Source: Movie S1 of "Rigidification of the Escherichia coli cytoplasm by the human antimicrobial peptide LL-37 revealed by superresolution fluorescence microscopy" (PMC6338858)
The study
The authors image live E. coli before and after adding LL-37, a positively charged peptide, and track several components of the cytoplasm to ask what the peptide does inside the cell.

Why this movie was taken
It follows cell length, a marked DNA site and membrane permeability together in the same cell. Strain JCW154 carries a parS site near the chromosomal locus Right2; ParB-GFP polymerizes there and forms bright spots. Cells are plated in a microfluidic chamber. Flow of 4 µM LL-37 (1× the minimum inhibitory concentration) in warm, aerated growth medium, with 5 nM Sytox Orange, starts at t = 0. Left: phase contrast (cell outline and length). Middle, green: ParB-GFP. Right, orange: Sytox Orange, which fluoresces only once it reaches the cytoplasm and binds DNA. One frame every 12 s, 50 ms exposure per channel, 60 min in total; the printed clock runs from -10.0 to 49.8 min. No scale bar is visible in the frames supplied.

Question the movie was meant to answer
Do cell length, the ParB-GFP spots and the Sytox Orange signal change after LL-37 is added, and if so, when and how?

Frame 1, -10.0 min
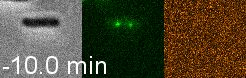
This is a single live E. coli cell, a rod whose envelope consists of an outer membrane, a thin peptidoglycan wall and a cytoplasmic membrane around a crowded interior. A growing cell inserts new wall along its sides and lengthens while it copies its chromosome and moves the sister copies apart. ParB-GFP marks one chromosomal site: the protein loads at parS near Right2 and spreads onto neighbouring DNA, so many copies gather into a focus. In healthy cells such loci jiggle within a small region, driven by thermal and metabolic activity, so the foci report both segregation and how freely the DNA can move.

The cell is still untreated. It is a smooth, phase-dense rod with no obvious constriction, so its cytoplasm appears intact and division is not visibly under way. Two ParB-GFP foci lie either side of midcell, about a third of a cell length apart, in a faint haze that is probably unbound ParB-GFP. The Right2 region has therefore most likely been replicated and its copies separated.

No Sytox Orange signal rises above noise, but the dye arrives only with LL-37, so this sets the background rather than testing the membrane. The peptide must cross both membranes to reach the DNA; growth, focus motion and dye entry will time its effects.

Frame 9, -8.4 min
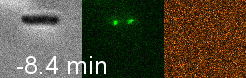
The untreated cell keeps its chromosome mobile: the two ParB-GFP foci shift by small amounts from frame to frame, as expected for DNA loci jostled in a metabolically active cytoplasm. They end slightly farther apart than at the start, but most of that change came in the first step, so it may be jiggling rather than sustained segregation.

One focus broadens and appears as two close spots at about -9.2 to -9.0 min, then merges again and is still elongated at -8.4 min. This focus may hold two sister copies of Right2 that have been replicated but not yet separated. In fast-growing E. coli, overlapping replication rounds make this common. A ParB cluster changing shape, or noise in a short exposure, could look similar. The earlier reading of two separated copies may therefore undercount them.

The rod stays phase-dense, and any lengthening over 1.6 min is too small to measure here. Sytox Orange remains at background, with no dye yet supplied.

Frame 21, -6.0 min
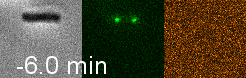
The untreated cell is probably growing: the rod appears a few percent longer than 2.4 min ago, with no constriction. That is near the measurement limit, but it fits a cell inserting new wall along its sides while turgor stretches the envelope.

Inside, the Right2 loci keep moving. The ParB-GFP foci draw closer by -8.0 min, hover there, then move apart between about -6.8 and -6.0 min to slightly beyond their starting distance. This reversal supports the earlier reading that the first widening was largely jiggling, and the new one needs to persist before it counts as segregation.

Both foci stretch at about -7.2 min, then look compact by -6.0 min. Unresolved sister copies of Right2 could sit in each focus, moving apart and together, but flexing of the ParB-coated DNA or motion during the exposure could also explain it. Two separated loci remain the safe count.

Sytox Orange stays at background, as expected before the dye is supplied.

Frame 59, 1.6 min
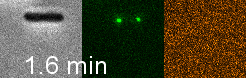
The cell segregated its sister loci and grew until LL-37 arrived, then began to shorten. The Right2 loci moved from just under half a cell length apart at -6.0 min to just over half by about -2.6 min, and held that wider spacing to 0.6 min. Because they outpaced the roughly 8% growth of the rod, and stayed apart, this counts as segregation rather than jiggling. One ParB-GFP focus became two joined spots at -1.0 min, again suggesting unresolved sisters. The ParB-GFP haze meanwhile fell to about half its starting level while the foci stayed bright; bleaching, dilution by growth, a focus change or ParB gathering on the DNA could each contribute.

The rod shortens from about 0.6 min and has lost about 5% by 1.6 min, more than half of its gain since -6.0 min. Wall already inserted cannot be removed this fast, so the stretched envelope is probably relaxing as turgor falls. LL-37 binding could let ions and water leak out, although an osmotic shift at the medium switch or a focus change could look similar.

Sytox Orange stays at background, so the cytoplasmic membrane shows no detectable opening to it yet. The foci are compact but still take steps as large as before, so DNA motion has not clearly changed.

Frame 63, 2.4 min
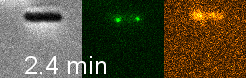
The cytoplasmic membrane has now become permeable: Sytox Orange is reaching the DNA. Its signal is absent at 1.8 min, appears faintly at 2.0 min, mostly in one half of the cell, then brightens and extends along the rod by 2.4 min. It forms two lobes with a dimmer midcell, each overlapping a ParB-GFP focus, so the dye is probably outlining two largely separated nucleoids. The brighter, earlier lobe may lie nearer the first membrane opening, or that half may simply hold more accessible DNA.

The rod loses another 5% or so of its length, much of it in one step at 2.0 min as the dye enters. The contraction thus has two stages. In other work on LL-37 and E. coli, a moderate shrinkage coincides with outer membrane permeabilization and a further one with cytoplasmic membrane permeabilization, presumably as osmolytes leave (PMC5509375). The same sequence would fit here, though the outer membrane is not marked.

The ParB-GFP haze also brightens by more than half at 2.0 min. The signal of the whole cell rises by about a fifth, so release from the foci or concentration by shrinkage cannot explain it alone; brighter GFP or some dye signal spilling into this channel is possible. Large proteins have at least not leaked out en masse. The Right2 foci shift little after 2.2 min, but this is too short to call them frozen.

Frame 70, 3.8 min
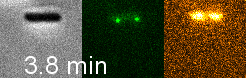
The cytoplasmic membrane stays permeable, and Sytox Orange keeps accumulating on the DNA, brightening through 3.8 min with no clear plateau. At 5 nM, dye supply and entry probably limit the rise, and many binding sites remain free. The fainter nucleoid nearly catches up by 2.8 min, so the early asymmetry fits entry nearer one half better than a lasting difference in DNA accessibility. The dimmer midcell persists, supporting two largely separated nucleoids.

Shortening has nearly stopped: the rod loses only another 2 to 3%, without regrowth. Most of the contraction thus came around the onset of permeabilization.

The Right2 loci are now still. From 2.4 min the step-to-step change in their separation falls to roughly a quarter of its size just before dye entry, about what measurement error alone would give. This arrest came within about half a minute of the dye. LL-37 entering with it could be crosslinking DNA and other polyanions, but lost metabolic energy or a more crowded cytoplasm could also slow the loci. In other work, denser E. coli cytoplasm goes with slower loci (PMC7522891). The ParB-GFP haze keeps brightening slightly, which argues against bulk protein leakage.

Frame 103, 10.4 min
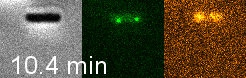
The permeabilized cell now loses Sytox Orange signal from its DNA while its ParB-GFP haze keeps brightening. The dye signal fluctuates without a further steady rise from 3.8 to about 7.2 min, then falls to about two thirds of its peak by 10.4 min. The earlier idea of supply-limited filling of free sites is therefore incomplete, since dye is still flowing. LL-37, positively charged and far more abundant than the dye, is probably accumulating on the DNA and displacing it. Photobleaching or altered DNA packing could contribute. DNA loss is unlikely, because the two lobes and both ParB-GFP foci remain in place.

The haze reaches about three times its level just before LL-37, and the signal of the whole cell is up by about half. Because it rises while Sytox Orange falls, dye spilling into this channel is not the cause. The foci lose too little to supply it, so ParB-GFP probably fluoresces more, for example as more of its chromophore matures or as conditions inside the cell change.

The Right2 loci stay still for 6.6 min, so the loss of motion now looks sustained. LL-37 crosslinking DNA and other polyanions fits both this and dye displacement, but energy loss remains possible. The rod contracts a last 3% or so by about 9 min, and the loci draw together with it. It does not regrow and stays phase-dense, so the cell has stopped growing without lysing.

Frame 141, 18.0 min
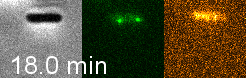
The permeabilized cell's DNA keeps losing Sytox Orange signal to a low point at about 13 to 14 min, a little under half of the earlier peak, and then begins to regain it. By 18.0 min the signal is about half as bright again as at the low point. The earlier inference that LL-37 progressively displaces the dye is therefore weaker, as is photobleaching under constant exposure. Displacement followed by slow exchange with fresh dye, or a change in DNA packing, would fit a dip and recovery better. The midcell gap fills at 13.0 and 18.0 min but is visible between them, so this is not evidence that the nucleoids have merged.

The Right2 loci keep the same spacing for another 7.6 min, and their slight shift matches that of the whole cell, indicating drift rather than DNA motion. This strengthens the case for a rigid interior, probably DNA and other polyanions linked by LL-37, though energy loss could contribute.

The ParB-GFP haze stops brightening at about 12 min and holds at roughly three times its level before treatment. The rod length is constant. The phase-dense body and the strong haze still argue against lysis.

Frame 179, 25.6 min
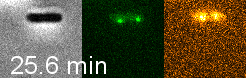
The arrested cell stays permeable, and its DNA goes on regaining Sytox Orange until about 22 min, when the signal levels off. It is now some 70% brighter than at the low point at 13 to 14 min and about four fifths of the first peak. Individual frames still scatter, but the gradual rise is larger than that scatter. One-way displacement of dye by LL-37 therefore looks unlikely as the main cause of the earlier dimming. Exchange with fresh dye, slow changes in DNA accessibility or a slow focus change could all explain a signal that falls and recovers. The dim midcell gap is clear again at 25.6 min, so the two nucleoids remain separate.

The Right2 loci hold their positions and spacing for another 7.6 min, with only flicker in ParB-GFP brightness. The chromosome therefore remains immobilized even as dye binding changes, consistent with a lasting LL-37-linked network of DNA and other polyanions, though energy loss is not excluded. The rod does not regrow, and its phase-dense body and steady ParB-GFP haze still argue against lysis.

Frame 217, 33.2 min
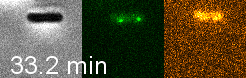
The cell remains in the same arrested, permeable state, with no sign of repair or regrowth after half an hour in LL-37. The Sytox Orange signal on its DNA dips at about 26 to 28 min, is brighter at 30.6 to 32.0 min and eases again by 33.2 min. These swings are small: the signal stays well above its low point at 13 to 14 min and near the level reached by 22 min. The recovery was therefore lasting, and the DNA-bound dye is now roughly steady.

The two Right2 loci keep their spacing, and their tiny shift follows the whole cell. Neither ParB-GFP focus splits or stretches as before treatment, so segregation appears halted as well as jiggling. ParB stays clustered at parS, which suggests that LL-37 immobilizes the chromosome without stripping this protein from it; links between DNA and other polyanions remain the likely cause, with energy loss possible. Constant rod length, phase density and the ParB-GFP haze again argue against lysis.

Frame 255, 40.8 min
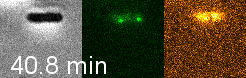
The cell did not visibly change its arrested, permeable state. The Right2 loci remain pinned: both ParB-GFP foci hold their spacing and their places in the rod for another 7.6 min, and the little jitter left is no more than measurement error would give. In other work, motion inside E. coli is strongly suppressed when metabolism is inhibited (PMC11604964), so energy loss could account for part of this. A loss of motion this complete and lasting still makes a physical restraint attractive, probably LL-37 linking DNA to other polyanions. Tighter packing in the shortened cell could add to it, so this movie alone does not prove crosslinking.

The DNA keeps its bound Sytox Orange, somewhat brighter from 35.8 to 38.2 min and easing by 40.8 min, within its earlier swings. Dye binding thus still looks roughly steady, with no sign that the membrane has resealed or the DNA has been lost. The rod neither regrows nor shrinks further, and it stays phase-dense with its ParB-GFP haze, so the cell is halted but not lysed.

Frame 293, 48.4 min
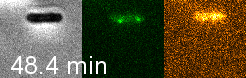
The cell stays arrested, permeable and unlysed almost to the end of the recording. The Right2 loci remain pinned, with both ParB-GFP foci at the same spacing and the same places in the rod. The foci stand out less from the haze at 48.4 min. Part of this is flicker, as at 43.4 min, but they have also faded slowly, by roughly a quarter since about 14 min, without spreading. Bleaching or a slow loss of ParB from parS could explain this; the haze has hardly dimmed over the same time, which leaves some loss possible.

The DNA keeps its bound Sytox Orange, which dips at 47.2 min and recovers by 48.4 min, within its earlier swings. The membrane shows no sign of resealing, and rod length is constant.

One earlier inference needs tempering: the retained ParB-GFP haze argues against lysis, but not necessarily for a membrane that still blocks proteins. If LL-37 links DNA, ribosomes and other polyanions, as the frozen loci suggest, that network could itself trap proteins inside. This movie cannot separate the two, because it does not follow the haze's own mobility.

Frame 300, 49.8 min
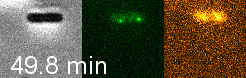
The cell did not visibly change, and it ends the recording arrested, permeable and unlysed. Both ParB-GFP foci are compact at 49.8 min at unchanged spacing, so although they have slowly faded, ParB still holds parS. The DNA keeps its Sytox Orange, again in two lobes with a dimmer midcell, so the nucleoids stay separate. Rod length is constant.

Over the whole movie, the growing cell began to shorten at about 0.6 min after LL-37 flow started. Its cytoplasmic membrane admitted Sytox Orange from about 2.0 min, with a second step of shortening and a sudden brightening of the ParB-GFP haze, and within about half a minute the Right2 loci lost their wandering and stretching without recovering. This order suggests that LL-37 disturbed the envelope first, then entered and probably linked DNA to other polyanions in a rigid network. The movie shows lasting arrest, but LL-37 is unlabelled here, so its binding inside the cell remains inferred, and energy loss may contribute.

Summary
An untreated E. coli cell lengthens by inserting wall while its chromosome stays mobile and its sister loci separate. From -10.0 min to LL-37 arrival, this cell grew roughly 12%. Its two Right2 loci, marked by ParB-GFP, wandered, sometimes stretched or doubled, and ended about half again as far apart. They outpaced growth, so segregation occurred.

The cell began to shorten at about 0.6 min, probably as turgor fell. At about 2.0 min Sytox Orange reached DNA, first mostly in one half, then in two lobes that suggest separated nucleoids. At the same moment the rod shortened by another step and the ParB-GFP haze brightened. By 2.4 min the loci had stopped moving, and they stayed pinned to 49.8 min, drawing slightly closer only as the rod finished contracting by about 10 min, roughly 14% below its length at LL-37 arrival. Dye signal fell by about half to 13 to 14 min, then recovered to a steady level by about 22 min. The cell stayed phase-dense without clear regrowth. LL-37 probably entered and linked DNA to other polyanions, but the peptide is unlabelled and energy loss may contribute.

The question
All three readouts change within about 2.5 min of LL-37 flow. Length rises until about 0.4 min, falls gradually from 0.6 min and again in a step at 2.0 min, and is nearly stable from 3.8 min (compare 0.2, 1.8, 2.4 and 10.4 min). Sytox Orange is absent at 1.8 min, faint at 2.0 min, spread along the rod by 2.4 min, at its peak from about 3.8 to 7 min, lowest at 13 to 14 min, and steady at about four fifths of its peak from 22 min. The ParB-GFP foci persist but stop wandering and stretching by about 2.4 min; what jitter remains is no larger than measurement error. The haze jumps at 2.0 min, rises to about three times its earlier level by about 12 min and stays there, while the foci slowly fade.

The movie answers whether, when and in what order clearly for this cell: shortening first, then dye entry, then locus arrest within about half a minute. It answers how only partly, because it does not show crosslinking.

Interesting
1. Shortening comes in two stages, one before detectable dye entry and one with it. In earlier work on LL-37, shrinkage accompanied outer membrane and then cytoplasmic membrane permeabilization (PMC5509375), which would fit. I am fairly sure of the order, less of the cause, because the medium switch falls near the first stage. A periplasmic marker with peptide-free medium switches would separate outer membrane damage from an osmotic change.

2. Sytox Orange appears first mostly in one half of the cell, and the other nearly catches up by 2.8 min. The membrane may open locally, perhaps near a pole. Confidence is low to moderate in one noisy cell. Fluorescent LL-37, fast imaging and many cells with marked old poles would test this.

3. The ParB-GFP haze brightens as the membrane opens, and so does the whole cell, by about half. Shrinkage alone would not raise the total, and the haze kept rising as Sytox Orange fell, so dye spillover is unlikely. Cells in the study's recording at 8 µM brighten too. ParB-GFP may become more fluorescent, or leave DNA while staying trapped inside. I am sure of the rise, unsure why. Untagged GFP, a pH sensor, photobleaching recovery and an ATP-depleted control would distinguish these.

